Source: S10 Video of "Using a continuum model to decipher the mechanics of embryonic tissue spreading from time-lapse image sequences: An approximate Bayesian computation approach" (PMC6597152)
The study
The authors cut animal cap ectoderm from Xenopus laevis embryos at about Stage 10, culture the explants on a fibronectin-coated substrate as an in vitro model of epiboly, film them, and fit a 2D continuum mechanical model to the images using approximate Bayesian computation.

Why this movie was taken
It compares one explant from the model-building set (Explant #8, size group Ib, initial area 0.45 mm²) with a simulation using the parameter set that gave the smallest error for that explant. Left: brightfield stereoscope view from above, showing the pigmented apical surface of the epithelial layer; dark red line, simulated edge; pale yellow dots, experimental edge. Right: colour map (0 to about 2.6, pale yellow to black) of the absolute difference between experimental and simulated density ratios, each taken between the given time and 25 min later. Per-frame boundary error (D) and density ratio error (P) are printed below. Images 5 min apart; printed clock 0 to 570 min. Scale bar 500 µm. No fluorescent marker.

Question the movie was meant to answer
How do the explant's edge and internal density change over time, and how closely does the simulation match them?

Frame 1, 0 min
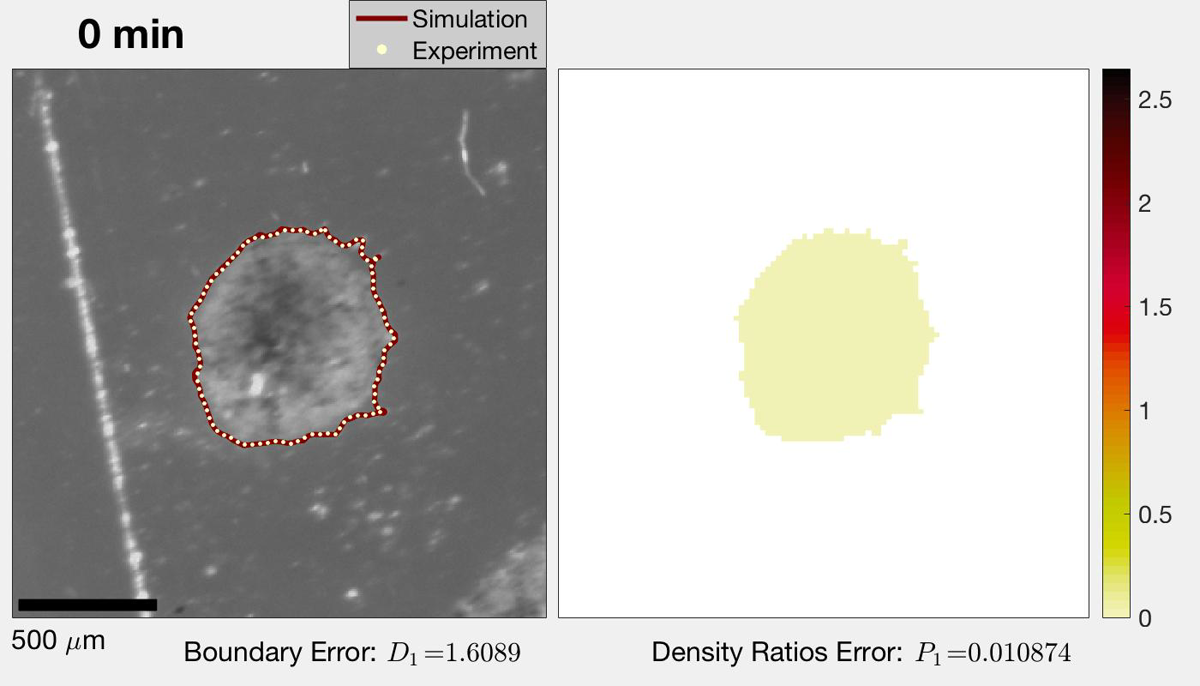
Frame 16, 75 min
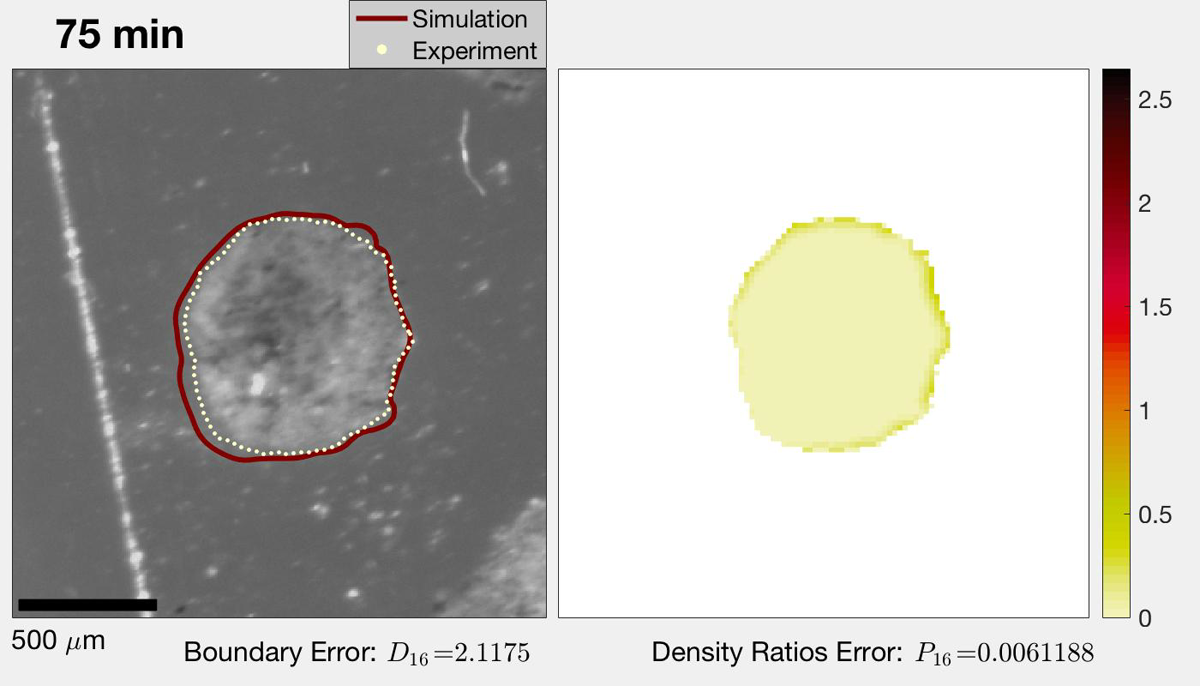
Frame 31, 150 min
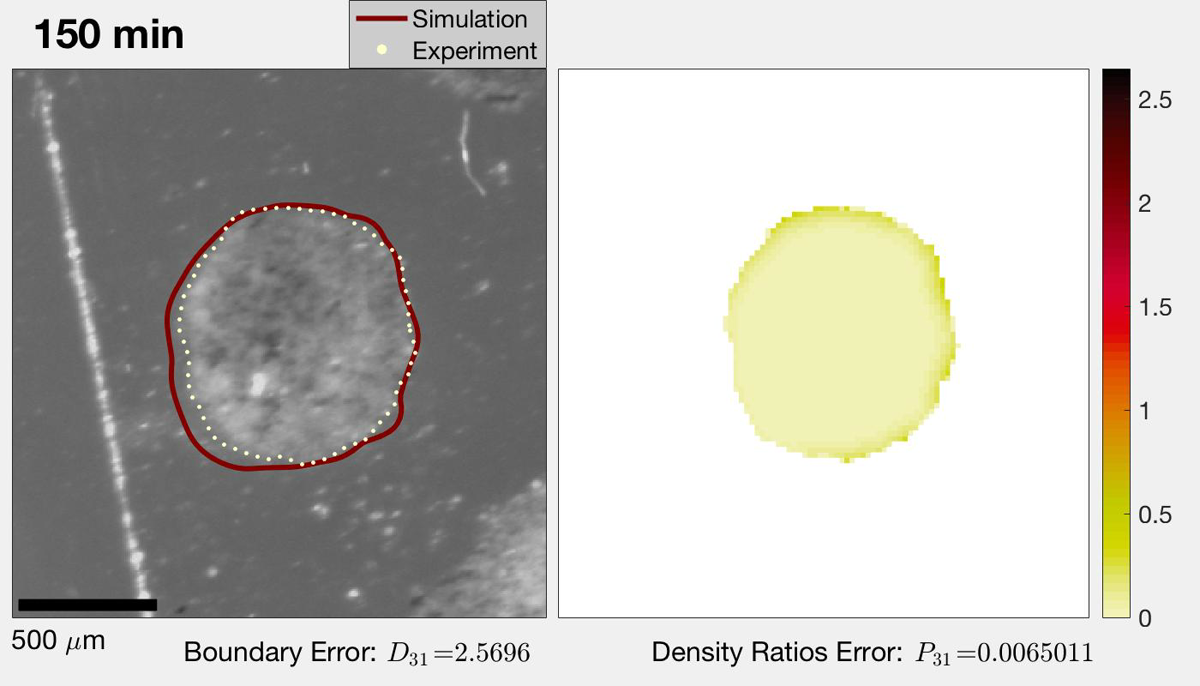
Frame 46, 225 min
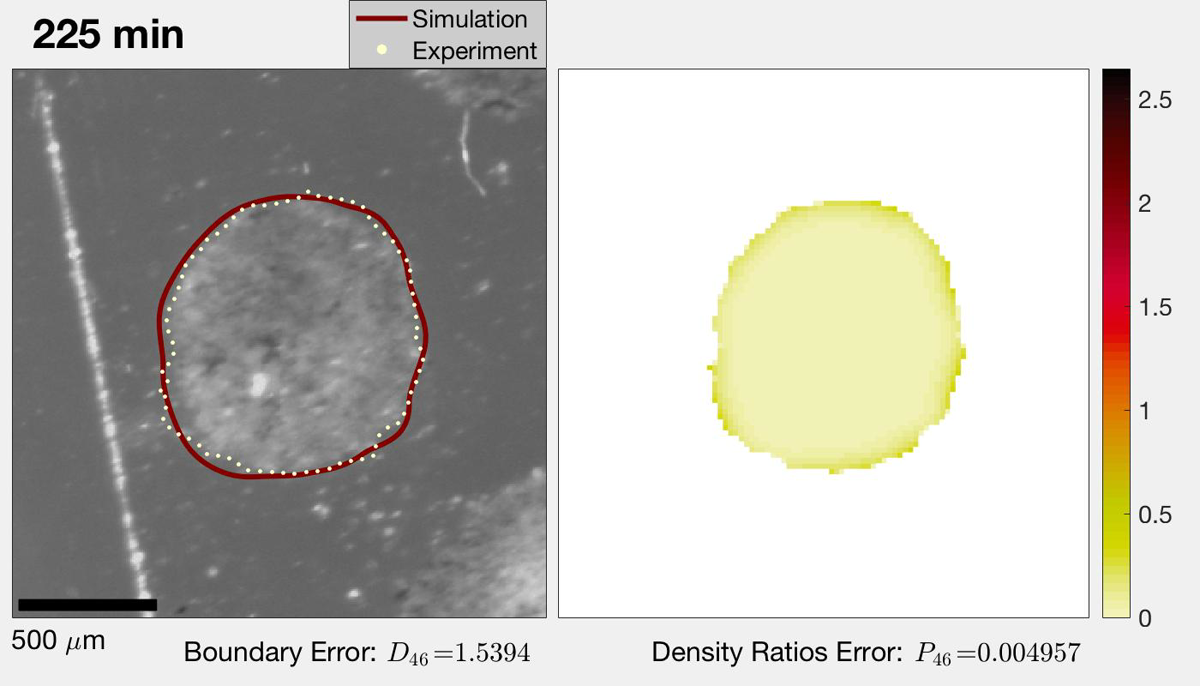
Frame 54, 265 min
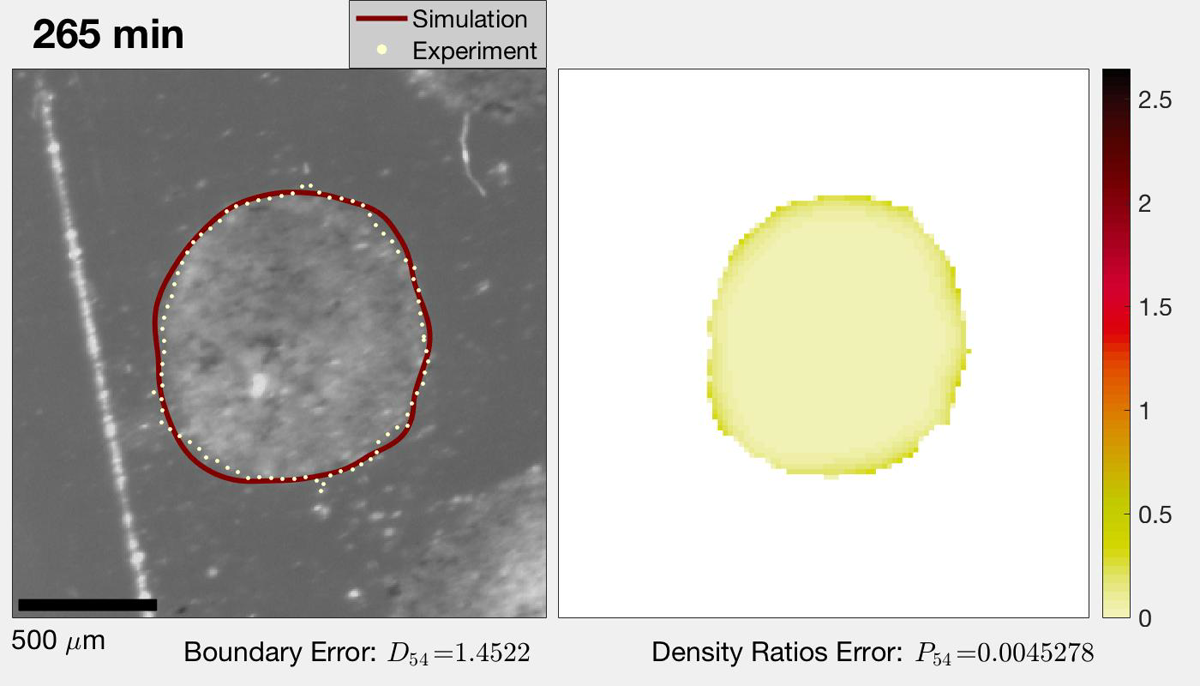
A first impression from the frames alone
The ectoderm starts slowly and holds its pace, while the best-fit model starts at once and slows late. Seen: more than half of the simulation's early lead in area opens within 15 min. The simulated edge then advances about 30 µm per 75 min, falling to about 20 µm in 70 min and 5-8 µm in the last 25 min. Most of the real margin keeps roughly 0.3-0.5 µm/min and is still moving at 570 min with traced area about tripled. So the mismatch lies in the time course as well as in size. Inference: margin traction or adhesion may build up over the first hour, and the sheet may relax stress later by junction remodelling or radial intercalation, none of which constant elastic and traction parameters would give. Part of both the early lag and the late lead comes from changes in how the edge was traced.

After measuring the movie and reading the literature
Model's late slowdown is a built-in growth limit
The simulated frog-skin edge leaps ahead at the start and brakes after about 500 minutes because of its starting condition and a coded limit on added tissue, while the real sheet in this movie shows no slow start at its edge and keeps spreading.

What could not be settled comes first: the authors' code was not run, no force or intercalation was measured, and one other explant (B) does show interior stretch building up over its first hour. My claim about the start is therefore limited to this explant's margin.

The first reader saw a model that starts too fast and stops too soon around a tissue that starts slowly and keeps going. The model half is right; the slow start is not supported here.

The simulated edge moves at 1.89 µm/min for 15 min, holds 0.40 µm/min from 150 to 500 min, then breaks to 0.27 and 0.21. Eq 6 gives the reason: material is added only until it equals half the initial mass, then supply is zero. Solving the published equations on a disc with the published Explant #8 values, without fitting, gives the cap at 506-507 min and the same speeds on either side. Across movies the prediction is right in 5 of 5: a break for #8, B and #1, none for #14 and #17, although #1 is about 20 min early and B shares #8's parameters. Deleting only the cap abolishes the break in both sets tested. The error-map rim fades one look-ahead window earlier.

The early lead is also built in: uniform tissue suddenly meets an edge density nine times lower, so the edge leaps, in 5 of 5 movies and with growth switched off in my solution.

In #8 the tissue does not wait. Kymographs show the margin advancing from the first frames; a one-criterion retrace is fastest first, then about 0.42-0.66 µm/min from 75 min on. Pigment texture, checked on synthetic stretches, expands most at 15-45 min, though its first 15 min are lower. Explants had adhered at least 30 min.

The drawn experimental edge exaggerates the mismatch, jumping outward four times with little change in the picture. The late excess survives retracing, about 678 against 630 µm.

So the mismatch does not require changing traction or junction remodelling; it follows mainly from two stated model choices and from tracing. This best set lies near the limits of the prior and outside the confidence intervals for #8, so the kink should not be generalised to all accepted fits.

One residue deserves a look: the real core grows about 1.67-fold while the model core hardly stretches (ln 0.51 against 0.005). That comparison rests on one explant and a disc version of the model, and the movie's error map does not show the early core error I expected.

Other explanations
(1) Traction or adhesion builds up over the first hour: about 15% in #8, open in Explant B. For: traced edge lags the model; in #8 the first 15-min interior strain (0.018) is below the next two (0.030, 0.032); in B interior strain rises nearly fourfold over 60 min; #17 also strains slowly early. Against: in #8 the retraced margin is fastest at the start and strain falls again by 45-60 min; #14 is highest at time 0; explants had adhered at least 30 min.
(2) Junction remodelling or intercalation needed to explain the late mismatch: about 10%. For: the tissue keeps moving. Against: the model ran at constant speed until its material supply was cut and keeps that speed without the cap. Intercalation may still feed the real tissue; untested.
(3) Tracing changes alone: about 15% for the whole mismatch, near certain as a contributor. For: four jumps in #8. Against: the simulated kink is independent of tracing, and the retrace still ends near 678 against 630 µm.
(4) Drift, focus or illumination: under 5%; drift is tiny and the brightness step at 265-270 min matches neither event.

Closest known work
Nearest, opened: PMC6597152 (source). Same explant, model and stated rules; what it does not do, in what I read, is connect cap and start condition to the time course, so what is left is a diagnosis rather than new biology. PMC11360141 (passages opened): intercalation raises the speed of Xenopus mesendoderm in an agent-based model; different tissue, no cap. PMC7174381 (abstract only): constant-speed colony edge in another model. PMC6859506 (abstract only): free-boundary epithelial model. The parent paper, Arciero et al. 2011, was not found in my searches and not read.

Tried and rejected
Fixed grey-level edge thresholds failed because tissue dims and illumination steps. The error-map centre stays at the lowest colour in the sampled frames of all four movies decoded, which does not show the 5-27% early core change predicted by my reading of the growth term, and disagrees with S3 Fig at 0 h; unresolved and counted against that detail. Other cap rules rejected by timing; starting at the limiting density gave a cap at 280 min. 'No explant has an initial ramp' was dropped after Explant B. 'The cap biases the size trends' was demoted after S1 Fig and S1 Table.

